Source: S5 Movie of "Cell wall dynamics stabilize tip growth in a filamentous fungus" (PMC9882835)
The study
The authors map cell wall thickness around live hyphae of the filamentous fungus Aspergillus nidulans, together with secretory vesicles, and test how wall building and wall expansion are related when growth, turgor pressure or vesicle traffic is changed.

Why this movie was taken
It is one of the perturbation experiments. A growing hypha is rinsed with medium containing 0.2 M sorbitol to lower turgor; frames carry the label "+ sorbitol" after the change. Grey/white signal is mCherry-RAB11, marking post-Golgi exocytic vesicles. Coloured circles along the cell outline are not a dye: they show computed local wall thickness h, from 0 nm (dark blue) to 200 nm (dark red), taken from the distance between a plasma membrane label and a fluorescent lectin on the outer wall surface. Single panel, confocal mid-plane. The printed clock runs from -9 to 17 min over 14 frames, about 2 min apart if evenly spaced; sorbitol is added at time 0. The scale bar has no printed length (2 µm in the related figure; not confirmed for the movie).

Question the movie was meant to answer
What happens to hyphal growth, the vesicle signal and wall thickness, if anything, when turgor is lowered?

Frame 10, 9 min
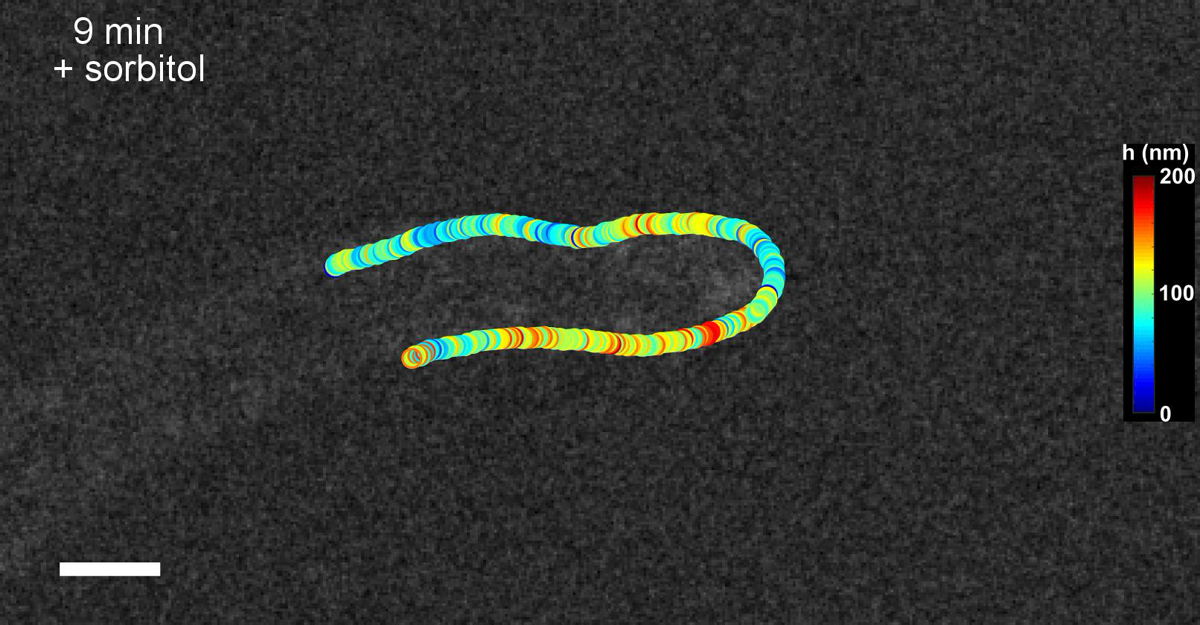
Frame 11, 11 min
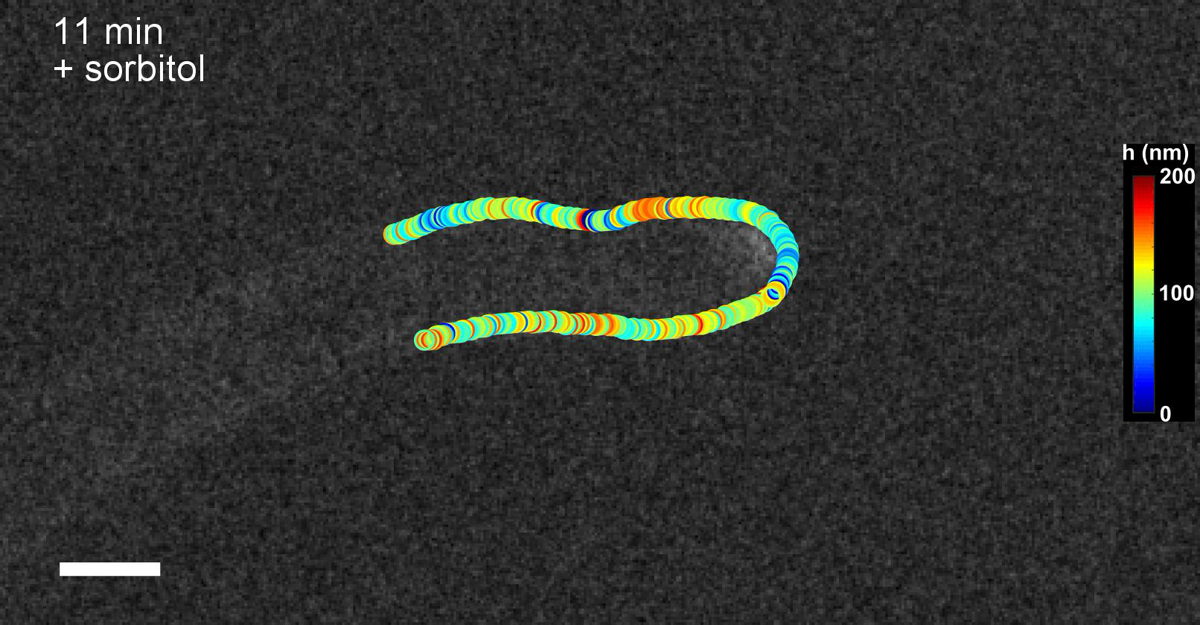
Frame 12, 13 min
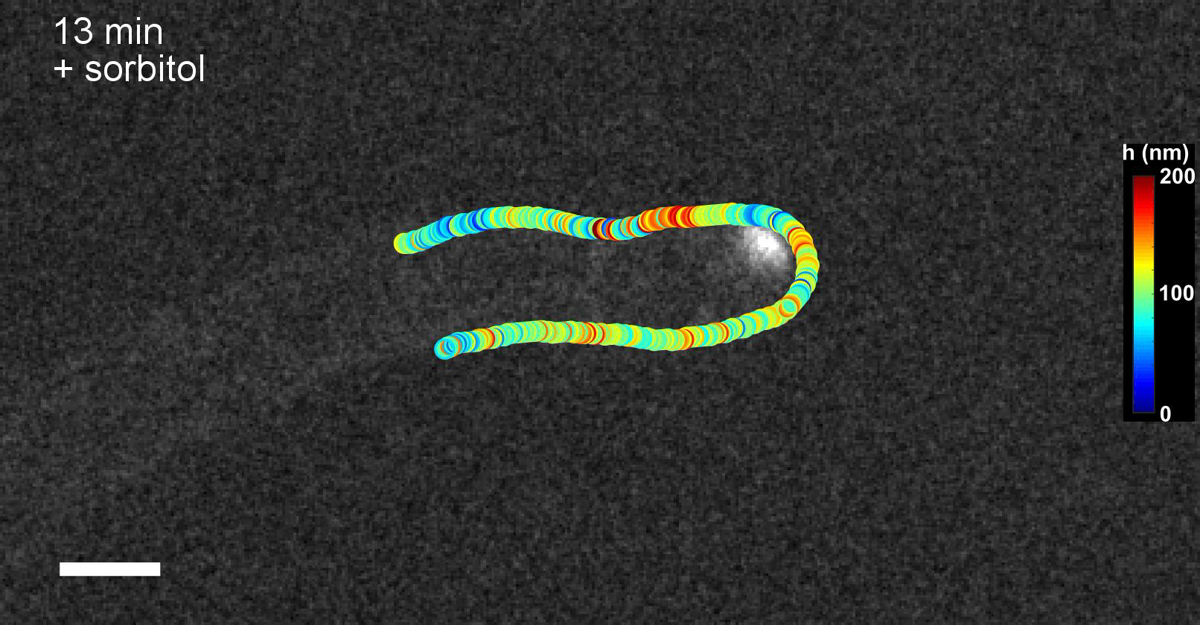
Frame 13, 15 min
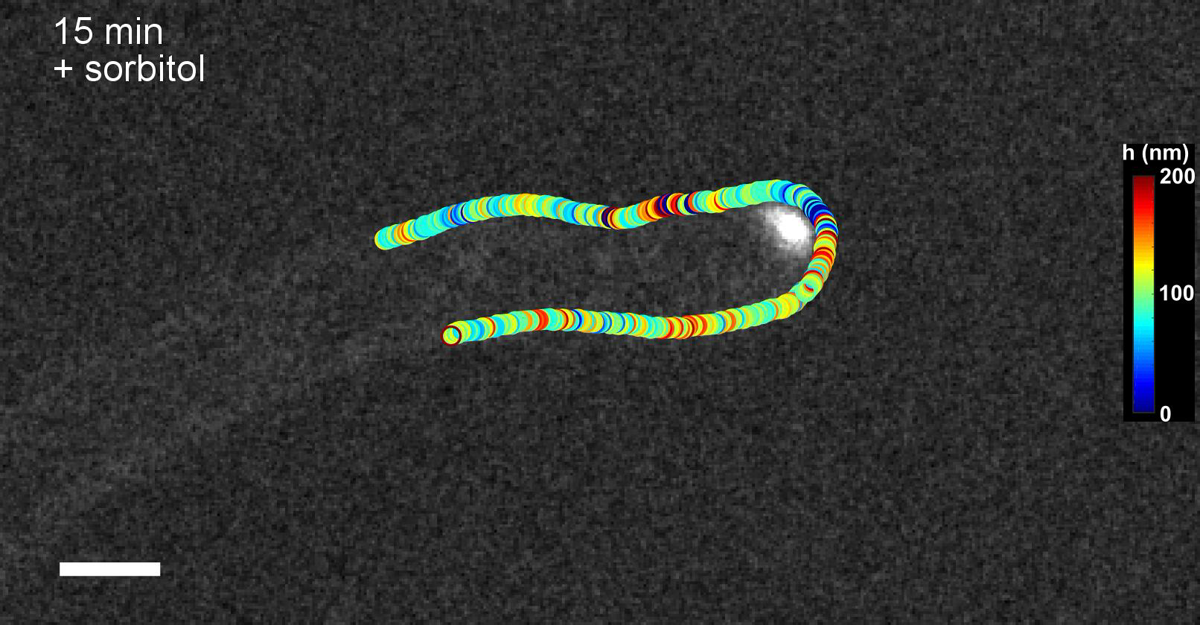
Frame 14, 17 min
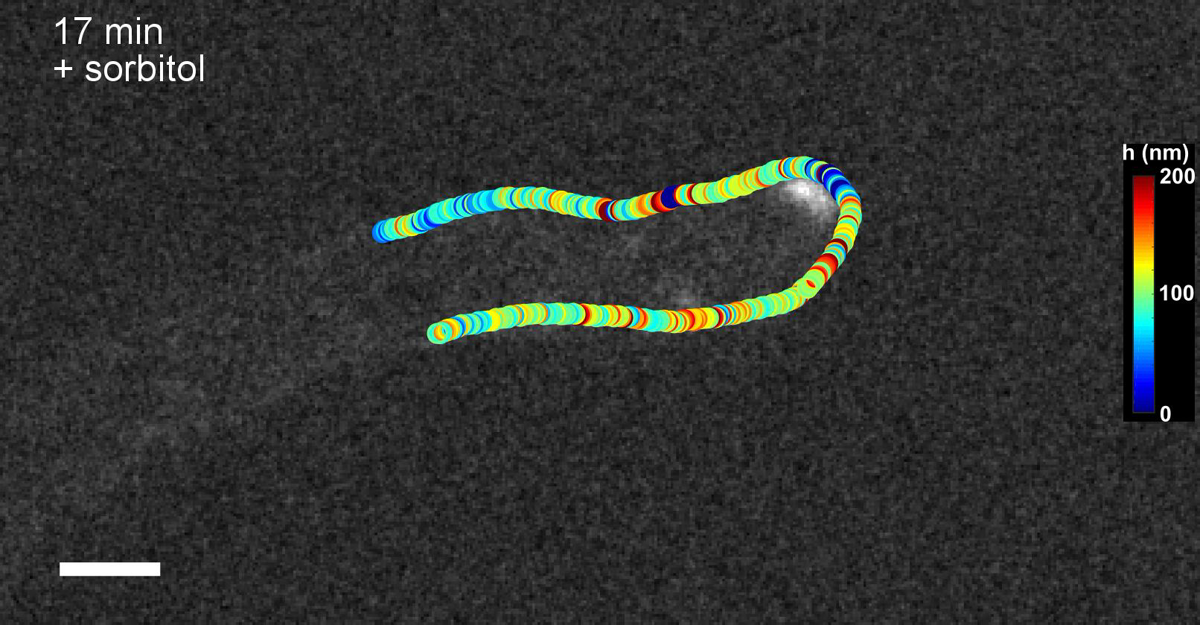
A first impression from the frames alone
Tip growth restarts along a new, off-centre axis, and the vesicle focus gets there before the bend. Seen: RAB11 is weak against the notched side of the dome at 11 min and forms a compact off-centre focus there at 13 min with only a slight bulge. The dome extends and bends to that side at 15-17 min, while the opposite side hardly moves. Inference: the stall erased or loosened the old polarity axis, and a new site was chosen before growth resumed. The background predicts stopping and perhaps restarting, but not a change of direction. The rinse also bent the cell, so handling may have biased the choice.

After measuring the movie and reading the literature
One hypha restarts off-axis after turgor stress
In the one hypha filmed, secretory vesicles regathered on one side of the tip after an osmotic stall and growth followed to that side, but the resulting bend is no larger than the wandering of unstressed hyphae, so a role for the stall is untested.

Not tested, and first: whether the stall caused the change of direction. The film holds one sorbitol hypha, no rinse-only control and 2-min sampling. The comparison that could be made, bend size against unstressed hyphae, came out against anything exceptional.

A hypha keeps its direction by delivering secretory vesicles to the centre of its dome. Here 0.2 M sorbitol lowers turgor, growth nearly stops, and about ten minutes later it resumes. The first reader said it resumes to one side, with vesicles there before the bend, and inferred that the stall had loosened the old axis.

The observation holds in 1 of 1 hypha. With outlines aligned on the old wall, the dome advanced evenly before sorbitol (39-41 px at every angle) and crept 6-18 px in 12 min. Between 13 and 17 min it advanced 17-27 px per frame on the notched side and 1-7 px opposite. RAB11 was slightly brighter on the other side at 9 min, 1.8-fold biased to the notched side at 11 min and fourfold at 13 min. The outline had advanced no more than 2 px between 9 and 11 min, so vesicles lead by at most one frame. By 13 min outgrowth was already skewed.

The focus then lay 0.33-0.59 of a radius off the rear axis, against at most 0.24 in 24 unstressed frames from three hyphae. Against a special restart, the 11-min offset (0.21) is ordinary. The bend, 21 degrees per width, is matched by unstressed hyphae (13-20), and the same measure reads 22 before the bend exists. Weaker biases to the same side occurred at -7, 1 and 7 min, and the hypha was turning that way before sorbitol. The rinse had moved the tip the opposite way.

A domain that lost its central hold and re-formed off-centre remains plausible, about 50%. Meandering is nearly as likely, about 37%. That an axis was erased and chosen anew is inference.

The source paper reports stall, vesicle loss and restart but, in what I read, no direction. Fig 5D appears to show this cell only to 5 min, and Fig 5E has no angle. For hyphae meeting a post it does report dispersal and a new axis, and Neurospora work links loss of the vesicle centre at obstacles to loss of directional memory. What is left as new is one off-axis restart without an obstacle. The deciding test is restart angle in many sorbitol and rinse-only hyphae.

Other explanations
1. Ordinary meandering coinciding with restart, about 37%. For: 5 of 5 unstressed hyphae bend comparably, as do the two in S4B Fig by eye; this hypha turned the same way before sorbitol. Against: focus offset 0.33-0.59 radius in frames 12-14 is outside the unstressed range (up to 0.24), but frames within a hypha are not independent.

2. Bias by rinse flow, displacement or a sorbitol gradient, about 12% as main cause. For: the tip was shifted down and backwards by about 34 and 23 px between frames 5 and 6, and it restarts upward. Against: about ten minutes pass, and at frame 10 the signal is slightly on the other side. No rinse-only control, so untested.

3. Drift, focal tilt or overlay error, under 3%. For: the cell drifts upward in frames 11-14, and focus depth cannot be checked. Against: the bend survives registration at about 1 px, and the raw RAB11 focus lies inside the bulge.

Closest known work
PMC9882835 (source, opened) is the nearest: same fungus, marker and sorbitol stall, and vesicle dispersal followed by a new growth axis after post contact. Left as new: only that one hypha restarted off-axis after a turgor drop without an obstacle. It cites fission yeast work (ref 40) as parallel for domain loss under sorbitol; I could not open that, and it may contain the closest result.

PMC6613077 (opened, passages): Neurospora; directional memory is held by the Spitzenkörper and lost when it disappears at an obstacle, then new centres form in daughter branches. Differs: contact and splitting, no turgor shift.

PMC4371639 (opened, passages): Candida; touch moves the Spitzenkörper off-centre and growth follows the contour. Differs: contact stimulus.

PMC1885950 (search list only, not opened): calcium-dependent hyphal orientation in Candida.

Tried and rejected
Needed and not possible: more sorbitol hyphae, rinse-only control, faster sampling, a polarity marker.

Run and against the claim: bend size is not exceptional; the turn measure gives 22 deg at frame 11 before the bend, so it cannot resolve the effect; frame 11 offset (0.21 radius) is within the unstressed range; the hypha had turned the same way before sorbitol.

Run and for the claim: drift rejected; focus offset in frames 12-14 above all 24 unstressed frames.

Vesicles before bend: one frame of lead at most, resting on frame 11.

Discarded analyses: registrations with large residuals or flipped outlines; turn measures on S1 and S2 with clipped outlines, repeated in a check. Several searches returned no title or opening reporting restart angle after osmotic shock in hyphae; these match words in titles and abstracts only.

